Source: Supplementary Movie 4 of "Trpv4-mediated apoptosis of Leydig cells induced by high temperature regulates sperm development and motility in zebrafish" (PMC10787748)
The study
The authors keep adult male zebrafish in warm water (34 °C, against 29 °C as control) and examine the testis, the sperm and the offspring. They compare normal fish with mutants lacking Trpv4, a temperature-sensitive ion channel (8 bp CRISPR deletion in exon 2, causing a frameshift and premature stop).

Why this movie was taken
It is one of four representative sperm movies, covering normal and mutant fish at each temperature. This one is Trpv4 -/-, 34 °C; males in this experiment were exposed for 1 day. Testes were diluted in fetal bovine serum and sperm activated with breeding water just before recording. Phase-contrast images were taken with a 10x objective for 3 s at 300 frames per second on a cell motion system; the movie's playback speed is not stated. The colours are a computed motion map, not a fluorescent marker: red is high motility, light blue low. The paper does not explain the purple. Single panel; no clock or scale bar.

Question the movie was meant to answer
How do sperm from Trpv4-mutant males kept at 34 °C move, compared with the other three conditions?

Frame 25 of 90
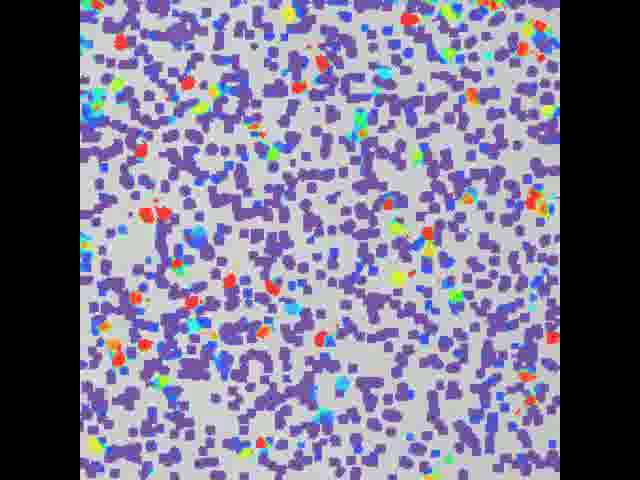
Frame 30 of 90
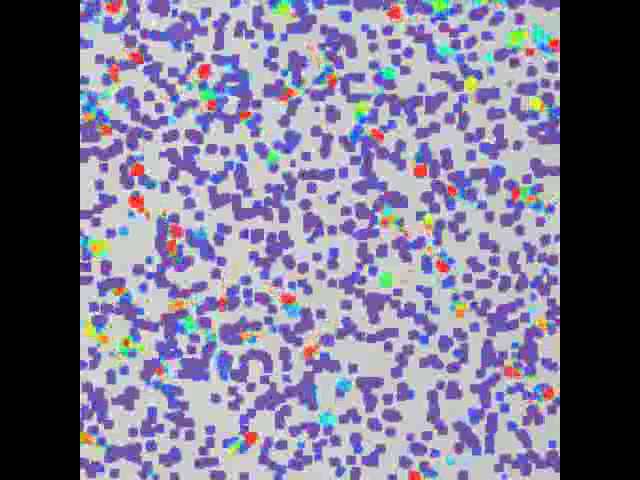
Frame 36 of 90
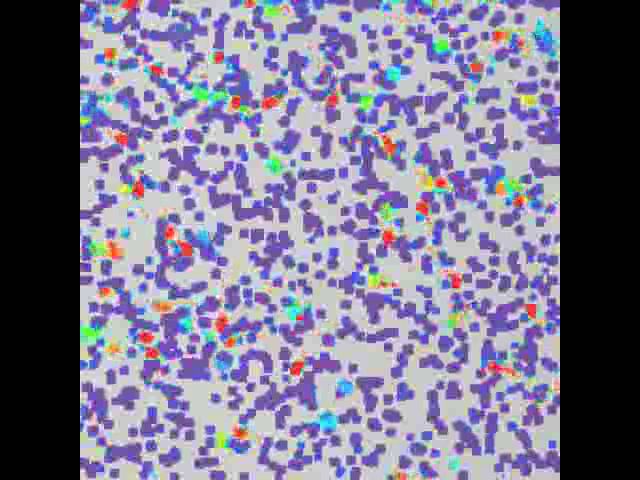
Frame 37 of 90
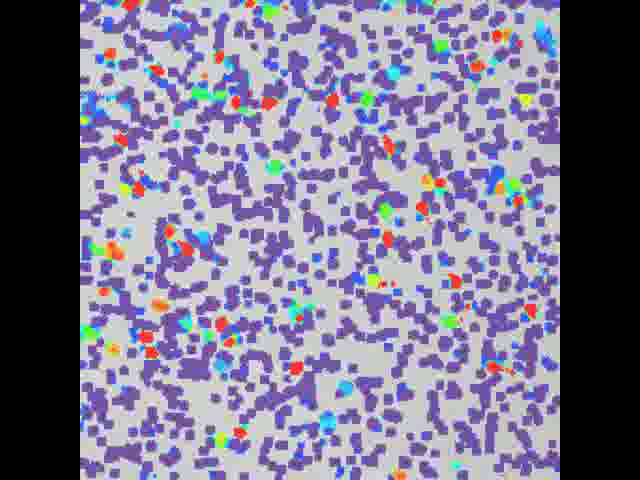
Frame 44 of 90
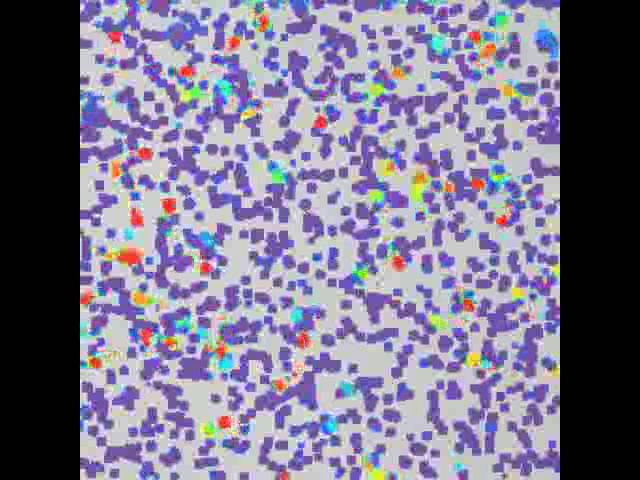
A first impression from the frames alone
Neighbouring swimmers curve in opposite senses in one field. Two long arcs can be followed in the close-ups. One high scorer comes down the clearing, swings toward the ring-shaped group, turns up past the large light-blue cell and ends heading back left, so it turns anticlockwise throughout. Another rises beside the column of immotile cells, keeps going up, then bends to the right, so it turns clockwise. Sperm circling close to a single surface often share one turning sense. Mixed senses would therefore suggest (inference) swimmers at both the upper and lower glass, free swimming in mid-depth, or cells that differ in which way the beat is biased. A pooled curvature score hides this, although it decides whether curvature reflects calcium-driven beat asymmetry or just surface capture.

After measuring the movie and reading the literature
Neighbouring zebrafish sperm curve in opposite directions
In the recordings from warmed zebrafish, both mutant and normal, some sperm curve clockwise and others next to them anticlockwise, most keeping one direction for the few seconds filmed; the cause was not tested, and similar mixtures are known in mouse and bull sperm.

What could not be tested comes first. The movie is a motion map without focal depth, head side or flagellum, so nothing here can say why a sperm turns one way.

The first reader saw two swimmers in a field from heated Trpv4 mutants curving in opposite senses. That is real. The file holds about 45 distinct images, and my track maps match the shapes the authors plot in Fig 4b. The first cell goes nearly straight down the clearing until about frame 41, then swings anticlockwise by about 240°. The second turns clockwise by 121° to frame 65, as described, then bends back 60-80° beside other bright cells, where a swap is possible. So one of the two examples is not one-sided to the end.

Across the field 18 of 53 tracks are curved, 10 clockwise and 8 anticlockwise. Shuffling turn signs gives at most 11. Excluding tracks that come near any other detection leaves 10/7, 6/4 or 4/3, depending on the distance, so crossings do not create the mixture. Sense mostly persists (rho 0.44), but 4 of 17 tracks change sign between halves.

Among the other movies, only wild type at 34 °C repeats this securely: 6 clockwise and 16 anticlockwise, 23 of 25 tracks keeping sense (some are fragments of one cell), including neighbours about 26 pixels apart turning +692° and -578°. Immotile cells do not drift, which speaks against bulk flow. At 29 °C there are few curved tracks (1/4 and 3/8), and the mutant ones show no persistence (rho 0.00) and barely exceed chance. I therefore claim the mixture for the two 34 °C recordings, one mutant and one normal; it is not a mark of the mutation.

The interpretation is partly supported. Mixed senses are compatible with two surfaces, mid-depth swimming or differing beat bias, but also with a single surface and either face up, as in non-rolling mouse sperm (PMC4354980). Bull sperm show unequal mixtures too (PMC13187331), and calcium tightens zebrafish paths (PMC4749565). Turning sense alone does not separate calcium-driven asymmetry from surface capture (inference).

The paper reports small circles in heated wild type and draws undirected trajectories in Fig 4 and Supplementary Figs 9 and 10. It plots speed, not curvature, so no pooled curvature score hides the sense.

The other three movies lean anticlockwise (10/28) while this one does not. With one recording each and Fisher p from 0.003 to 0.13 by criterion, that is only a lead. What remains new is a zebrafish count of a behaviour known in other sperm.

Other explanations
1. Tracks stitched across cells. For: dense field; the end of arc 2 is doubtful. Against: both senses remain in isolated tracks (10/7, 6/4, 4/3 in main); WT 34 °C multi-turn circles are visible by eye; maps match Fig 4b. 3%.
2. Random wandering. For: 4 of 17 main tracks change sign; mutant 29 °C is close to its null (11 against maximum 13) with no persistence. Against, in main: 18 curved against null maximum 11. 7% for main; a live explanation for mutant 29 °C.
3. Bulk flow. Against: zero drift of immotile cells and counter-turning neighbours about 26 px apart. 1%.
4. Collisions or hydrodynamic contact set the turns. For: arc 2 reverses among other swimmers; counter-rotating neighbours pass within about 15 px. Against: in main, headings in curved tracks change near-linearly (r2 0.82-1.0). Not tested directly. 9% as main cause.
5. A Trpv4- or heat-specific change in handedness. Main is balanced (10/8), the other three pooled are 10/28 (p=0.005 at this criterion; 0.001-0.21 over 18 criteria). Main versus others: Fisher 0.003-0.13; main versus WT 34 °C 0.024-0.15. One recording per condition, overlapping criteria, uncorrected. 5% (not exclusive of the mechanism above).

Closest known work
Nearest, passages opened: PMC4354980, mouse sperm that do not roll circle clockwise or anticlockwise by head side; rare rolling switches the sense. Same: both senses, mostly persistent, occasional switching. Differs: mouse, head side resolved.
PMC13187331 (opened): bull sperm trapped at pillars, 85±11% anticlockwise, rolling reverses it. Same: unequal mixture. Differs: bull, viscous medium, pillars.
PMC4749565 (opened): zebrafish sperm path curvature rises with Ca2+; direction arrows are drawn, but the passages read do not tabulate the sense, and its figures were not viewed.
PMC8249298 (opened): human sperm roll one way at both surfaces; not circling sense.
PMC10787748 (source, passages): undirected circles.
Left as new: only a count of turning sense in zebrafish sperm, which the open-access searches did not turn up.

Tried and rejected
My first draft said the mixture with persistent sense was in all four movies; the per-movie null and isolation tests support that only in the two 34 °C movies, so it was narrowed. Duplicate frames and codec: handled. Raw fragments versus gap-closed, deduplicated and isolated tracks: both senses remain in main and WT 34 °C. Speed difference between senses as a sign of two depths: none (main 5.0 versus 4.6 px per image; WT 34 °C 2.8 versus 3.0). Clear reversals within one track: 2 of 31 main, one being arc 2; 1 of 24 WT 34 °C. Balance difference between conditions: criterion-dependent, set aside.

